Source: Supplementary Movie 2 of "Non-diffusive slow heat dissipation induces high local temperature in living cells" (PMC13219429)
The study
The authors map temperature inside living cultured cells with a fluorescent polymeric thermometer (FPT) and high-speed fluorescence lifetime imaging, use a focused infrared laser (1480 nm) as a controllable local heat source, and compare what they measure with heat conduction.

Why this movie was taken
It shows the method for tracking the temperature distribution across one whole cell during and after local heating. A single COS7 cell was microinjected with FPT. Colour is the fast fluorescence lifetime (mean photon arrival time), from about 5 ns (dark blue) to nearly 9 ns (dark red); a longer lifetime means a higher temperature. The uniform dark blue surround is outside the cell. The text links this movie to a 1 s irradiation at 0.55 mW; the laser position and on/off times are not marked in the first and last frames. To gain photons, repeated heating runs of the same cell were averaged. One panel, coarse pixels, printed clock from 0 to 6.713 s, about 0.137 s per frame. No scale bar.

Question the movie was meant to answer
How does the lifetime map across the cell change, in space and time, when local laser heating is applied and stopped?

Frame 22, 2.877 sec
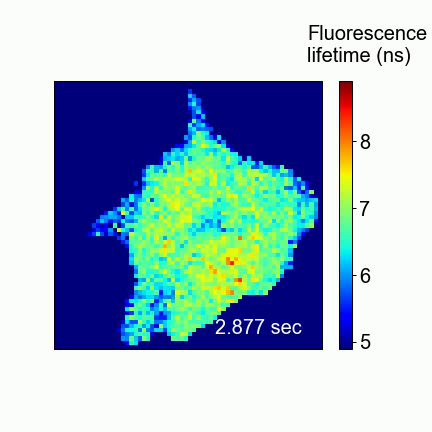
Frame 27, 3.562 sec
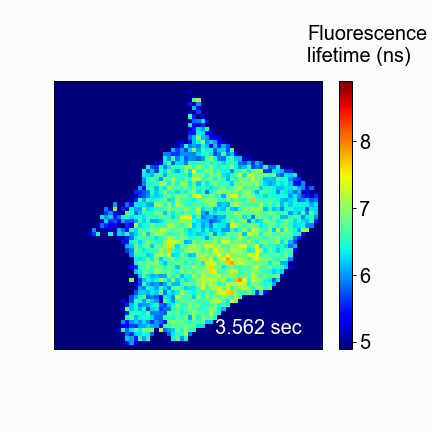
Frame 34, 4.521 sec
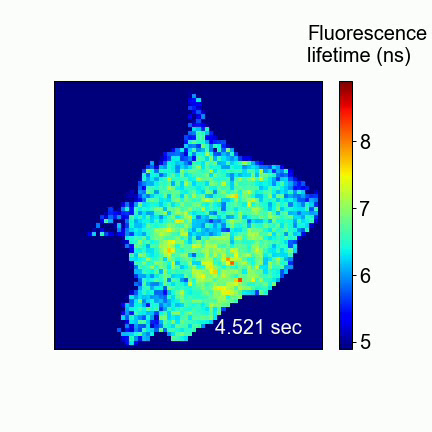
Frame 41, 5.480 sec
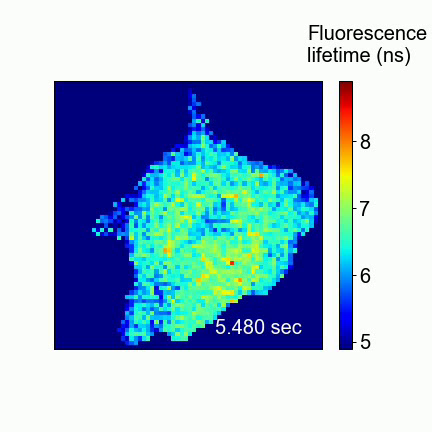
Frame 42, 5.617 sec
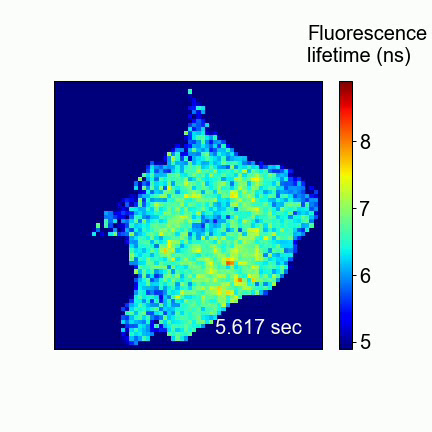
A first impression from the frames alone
The slow cooling tail is spread across the cell and does not keep the shape of the hot spot. Seen: at the height of the pulse (frame 20) FPT shows a steep peak, about 8.7 ns, grading toward the opposite margin. In frame 22 the excess is only about 0.4 ns at the former peak against about 0.25 ns at the far margin. By frame 23 no source-centred gradient remains, yet the notes measure a whole-cell excess of 0.13 ns that takes more than a second to fade. The slow part of the rise was also broad: the far margin gained about 0.3 ns after frame 15 and the peak about 0.5 ns. Inference: if FPT simply lagged by a fixed fraction of its local response, the residue should keep the shape of the peak. A flat residue fits real heat held on a scale larger than the cell better. Known physics: heat in water spreads over several hundred micrometres in about 0.8 s, similar to the depth over which 1480 nm light is absorbed, so a heated water column is the plain candidate. Slow release of heat from the cell interior after rapid internal equilibration is the more novel one. The map separates FPT lag from diffuse heat better than it separates these two heat reservoirs.

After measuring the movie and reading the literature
After local laser heating, leftover warmth is cell-wide
In four laser-heated cells the warmth left after the infrared beam stops is spread far more evenly than the hot spot was, and a calculation suggests, but does not prove, that ordinary heat flow from the warmed water around the cell could supply much of it.

The test that would settle the cause, the same thermometer in cell-free medium in the same dish with water depth varied, is not in these files. What follows separates what is seen from what is inferred.

Seen. When the infrared beam warms one spot in a COS7 cell, the excess is about 1.5 ns at the spot and 0.5 ns far away. After it stops, the remaining excess is nearly even. In the main cell its slope against the peak map is -0.02 [-0.28, 0.23] of the proportional value at frames 24-25, against 1.05 during heating; converting lifetime to temperature barely changes this. The residue is flatter than the peak in 4 of 4 cells, weakly so in the 0.5 s cell. It is not strictly flat everywhere: the 5 s cell keeps 0.39 [0.17, 0.64] of the shape, and the close-up Movie 6 keeps about 0.2 C more at its centre until about 0.2 s. Frame 22, part of the reader's evidence, was cut by the shutter during the scan and must be dropped.

The paper makes the slow tail its headline and notes whole-field relaxation over seconds, but ascribes it to non-diffusive dissipation in cells. Its conduction model begins with a 0.65 um hot sphere in an unheated surround, although the beam continues into the medium (Fig. 2a).

Inferred. Water absorbs 1480 nm light over hundreds of micrometres (established knowledge). An unfitted conduction calculation with that extended source gives tails of 17-18, 14, 9-10 and 7% at 0.27-1.1 s, against 19, 14, 11 and 7% in the main cell; the other three agree within roughly 1.5-fold. It gives slower tails after longer heating, a flat residue and weak area dependence. Liposomes cooled faster, but lay in 50 um wells between cover slips, not under 2 mL medium; modelled thin water cuts the tail from 17% to 6-8%. Heating only outside medium still gave a slow tail in cells.

Against this reading: modelled warming is two- to four-fold too low, early tails in Movies 4 and 5 are too small, late tails too large, and real liposomes fall lower than modelled. Nuclear, transcription-inhibitor and GPMV differences and local gradients need something more, perhaps a cellular or probe component. A reservoir that first equilibrates inside the cell would also look flat. I therefore put conduction from the medium as the main source at about 60%.

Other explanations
Cell-intrinsic slow reservoir (the authors' view), about 22% for most of the whole-cell tail. For: nucleus slower than cytoplasm, transcription inhibition faster, GPMVs faster, liposomes faster, and 5 s source weighting. Against: residue does not mark where heat was delivered in the main cell; outside heating gives a similar tail; conduction in water gives similar timing. A reservoir that equilibrates inside the cell first would also look flat, so the map cannot exclude it.
Mixture of conduction plus a small local cellular or probe part: included in the 60% when conduction is the larger share; the best reading of the 5 s cell, Movie 6 and Fig. 5.
FPT lag proportional to local response, about 5% for the late tail. Against: a ratio of 1 lies outside the interval at frames 2-6 in 4 of 4 cells, narrowly in Movie 3; Rhodamine B and Cy3 are reported to agree. It may add to the first one or two frames, which the authors also attribute to FPT relaxation.
Raster or shutter timing: explains frame 22 only.
Bleaching, drift, clipping: baseline returns within about 0.01 ns and clipped pixels are under 0.1%.
Stage, oil or objective heat: same class as the column, not separable here.

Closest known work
PMC13219429 (source, the only paper opened): same movie, slow tail, duration dependence, weak area dependence, and whole-field relaxation. Differs: it ascribes the tail to non-diffusive cellular dissipation and models a small hot sphere. Left as new: the residue-versus-peak shape test in 4 cells, and the extended-source calculation including chamber depth.
Seen as title and abstract opening only, not opened: PMC10959403 (transient optical thermometry in a microchamber), PMC4645119 (1455 nm microheating of neurons), PMC4369098 (conduction in infrared cochlear heating), PMC7242542 and PMC12677697 (the 10^5 gap debate). None is shown to make this test. Six searches found no reanalysis; that is limited evidence of absence.

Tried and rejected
Frame 22 as evidence of shape: rejected, raster timing. A strictly flat tail in all cells: rejected by the 5 s cell. Curvature of the lifetime-temperature relation as the cause of flatness: rejected, ratios change little in degrees. Purely proportional probe lag for the late tail: rejected, weakly in Movie 3. Full quantitative agreement of the conduction model: rejected. Not done: per-pixel two-component fits, Movie 7, SU-8 walls, convection, shutter jitter simulation.

